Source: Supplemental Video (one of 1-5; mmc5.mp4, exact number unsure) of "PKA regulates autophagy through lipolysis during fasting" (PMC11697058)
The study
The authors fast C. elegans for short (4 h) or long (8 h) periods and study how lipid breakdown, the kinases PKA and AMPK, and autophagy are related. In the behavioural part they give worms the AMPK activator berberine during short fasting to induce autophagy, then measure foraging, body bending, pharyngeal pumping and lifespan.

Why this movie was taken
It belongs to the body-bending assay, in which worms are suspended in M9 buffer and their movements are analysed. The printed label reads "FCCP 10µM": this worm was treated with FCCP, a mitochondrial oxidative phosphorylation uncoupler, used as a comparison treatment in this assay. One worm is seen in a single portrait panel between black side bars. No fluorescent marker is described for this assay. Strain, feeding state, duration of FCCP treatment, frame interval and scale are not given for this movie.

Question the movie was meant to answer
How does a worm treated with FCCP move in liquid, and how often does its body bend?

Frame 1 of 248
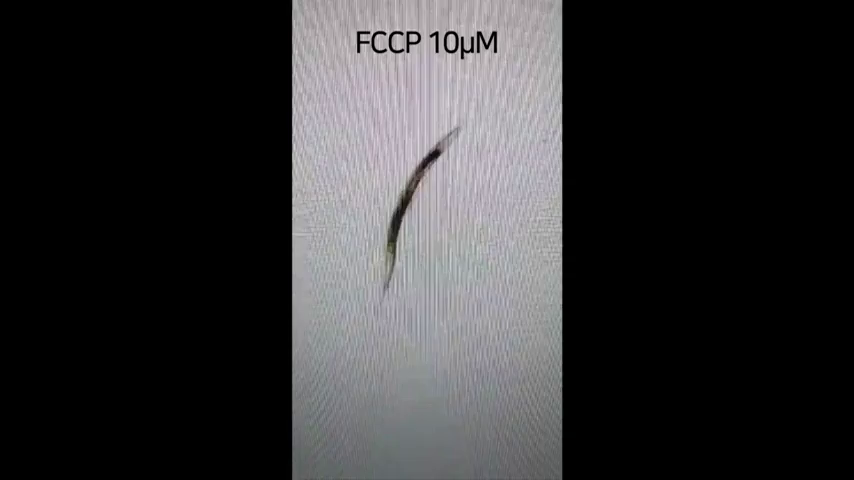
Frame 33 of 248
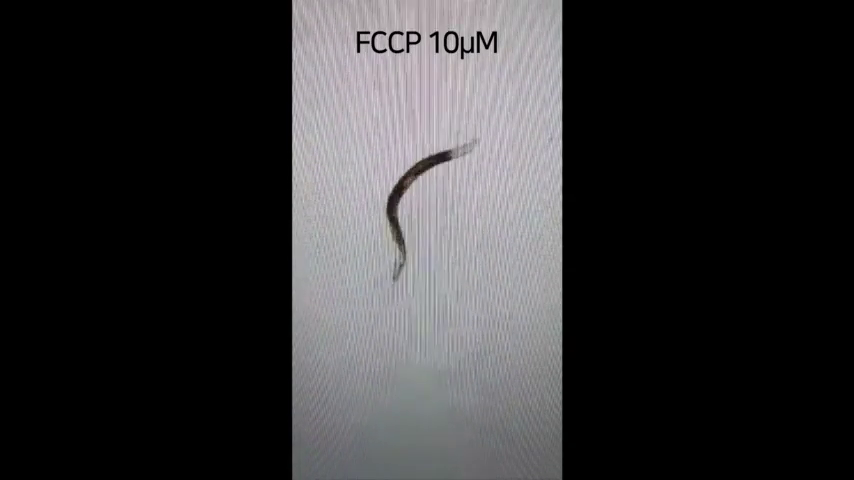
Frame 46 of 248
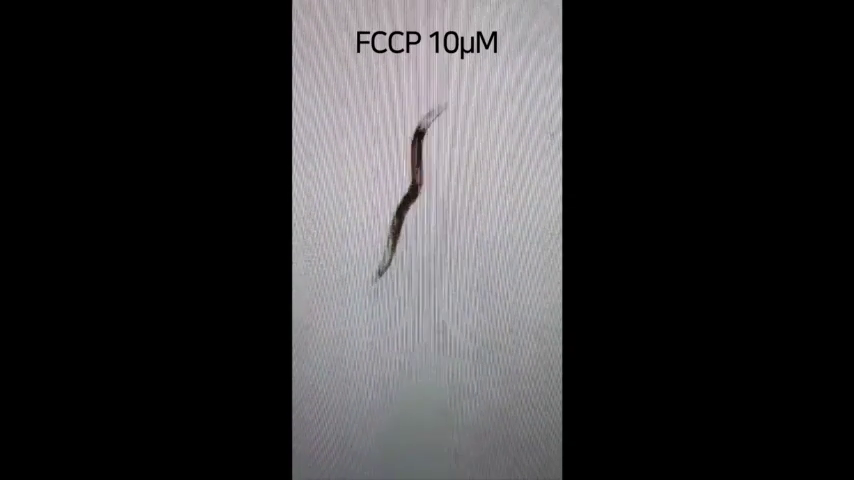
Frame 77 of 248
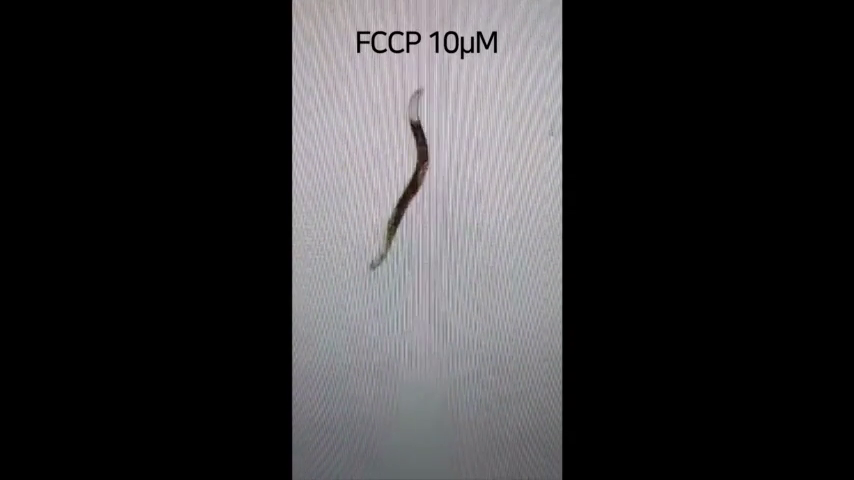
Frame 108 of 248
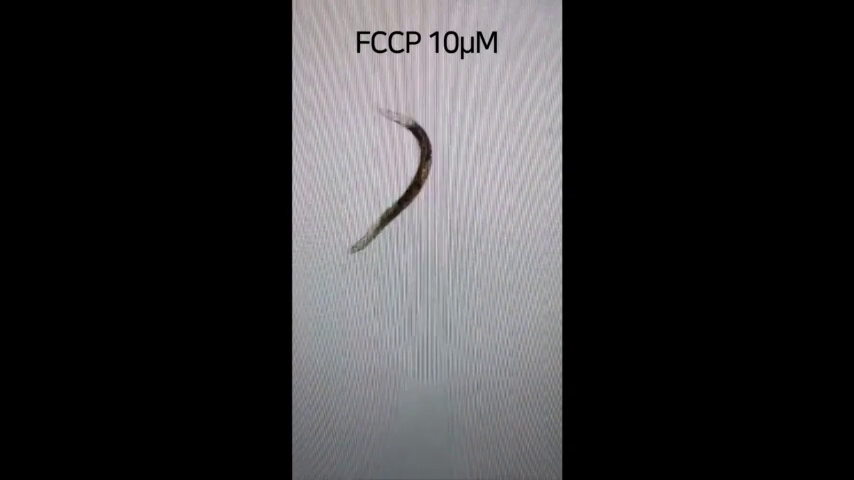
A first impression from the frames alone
The one-sided trunk bias changes sides across the pause. Seen: at the start the worm bends repeatedly toward one side (1, 14, 33), and the deepest trunk bends at 63 and 84 are on that side, with a clear opposite C at 56. The trunk becomes almost straight around 98, then every deep C lies on the other side (105-126, 147, 162, 182-189, 202, 224, 245). The notes describe only the later bias. Inference: both sides can dominate in turn, so a fixed weakness of one muscle side or one-sided damage is unlikely. A slowly switching command or steering state, with the pause as the moment of switching, would fit. A half-roll of the body about its long axis during the pause would look the same and cannot be excluded.

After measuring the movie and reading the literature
Uncoupler-treated worm bends lopsidedly, and may roll
One worm given the mitochondrial uncoupler FCCP bends mostly to one side of the picture in the later part of its movie, but its gut markings also change sides, as if its body rolled, so the apparent change of preferred side cannot be read as a nervous-system switch.

What cannot be settled comes first: there is one FCCP worm, one candidate transition and no ventral landmark. Cause and mechanism are untested.

This worm does swim lopsidedly. From frame 98 on its trunk curves toward image left in 93% of frames, averaging 67 degrees, and opposite swings barely pass straight. An opposite bias exists earlier, but only in frames 1-35 (mean -40 degrees); frames 36-97 are balanced (-3 degrees), including a clear opposite C at 56. The trunk is nearly straight around 94-100 and the large bias follows at once. So the later bias is confirmed, the earlier one is weak, and the pause did not separate two stable states.

None of the four other worms opened shows this: in all four, bend extremes alternate sides and midpoints average between -8 and +19 degrees, with untrackable stretches of two movies excluded.

The reading depends on whether image side is body side. A pale strip beside the anterior gut lies on the right early and on the left late. My first comparison used epochs chosen by eye, so I repeated it with seven equal epochs, correcting for bending and for slip along the body. In the FCCP worm 8 of 21 epoch pairs have opposite patterns (13 of 21 with weakly curved positions only); in each of the four other worms, 0 of 21. The gut view therefore changes here and is stable where worms bend more deeply. Axial roll is the likeliest cause, by inference; shifting gut contents or a partial roll would also fit, since the strip score drifts and is noisy.

Some results go against a neat account. Strip side does not predict bend side (r = 0.04 to 0.09), so roll alone does not create the bias, nor is a fixed weak side plus one half-roll shown. Equally, fixed weakness cannot be called unlikely, because that argument needs image side to equal anatomical side. A switching command rests on one event without an anatomical anchor.

The source paper plots only bend counts (Fig. 6D; copy in mmc3). Swim asymmetry is an established measure that rises with age (PMC4102393), and flipping sides while swimming is described in wild type (PMC12593005). My searches found neither under FCCP, which is weak evidence of absence. What remains is a single-animal case of known kinds, and a caution that side needs a landmark. Filming several vehicle and FCCP worms with a ventral marker would decide it.

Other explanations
1. Slowly switching steering command with the pause as the switch (about 15%). For: the large offset follows frames 94-100 at once. Against: the early bias was gone after frame 35; 1 event; no anatomical anchor. Not excluded.
2. Fixed one-sided weakness plus one 180-degree roll at the pause (about 10%). For: in the first 13 and last 92 frames the worm bends toward the strip. Against: overall strip-bend r is 0.04 to 0.09 and the gut pattern does not make one step at 98. Not excluded, so the first reader's claim that fixed weakness is unlikely does not hold.
3. Bias as described, but gut contents or tissue shifted without roll (about 12%). For: no vulva or cuticle landmark is resolved; drift is gradual. Against: 4 of 4 other worms, bending more deeply, keep their pattern.
4. Tracking or display artefact (about 3% for the late bias). Against: the Cs are plain by eye. Moire and ghosted frames limit the gut reading more.
5. Contact or drag holding the posture: not testable.

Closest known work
Nearest: PMC4102393 (CeleST, opened in passages). It defines swimming Asymmetry as mean curvature per stroke, uses absolute values because animals randomly favour either side relative to the camera, and reports asymmetry rising with age. Same: one-sided bias in a declining swimmer. Left over: an FCCP-labelled worm and drift of the bias within one recording.
PMC12593005 (opened in passages): about 30% of wild-type worms intersperse left-right head bends and flip over, seen from vulva side; it cites Bilbao et al. 2018 on roll maneuvers (not opened). Same: side swapping in ordinary swimming. Different: no uncoupler, no long one-sided C.
PMC2834598 (opened in passages): episodic swimming and quiescence in liquid; precedent for pauses, nothing on side in the passages read.

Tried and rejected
Raw gut asymmetry was ambiguous because it covaries with bending (r about -0.4 in three of four segments); curvature was then matched or regressed out. Matched curvature separates early from late for the 20-35% segment, but not clearly for 35-50, 50-65 or 65-80%. Hand-picked epochs were replaced by equal ones. Specific roll times near frames 14, 46 or 157 are not claimed. An apparent held C in Control after 216 was a tracking failure; the frames show ordinary bends. mmc8 frames 1-80 were dropped (moire). No real-time rates: frame interval is not given.

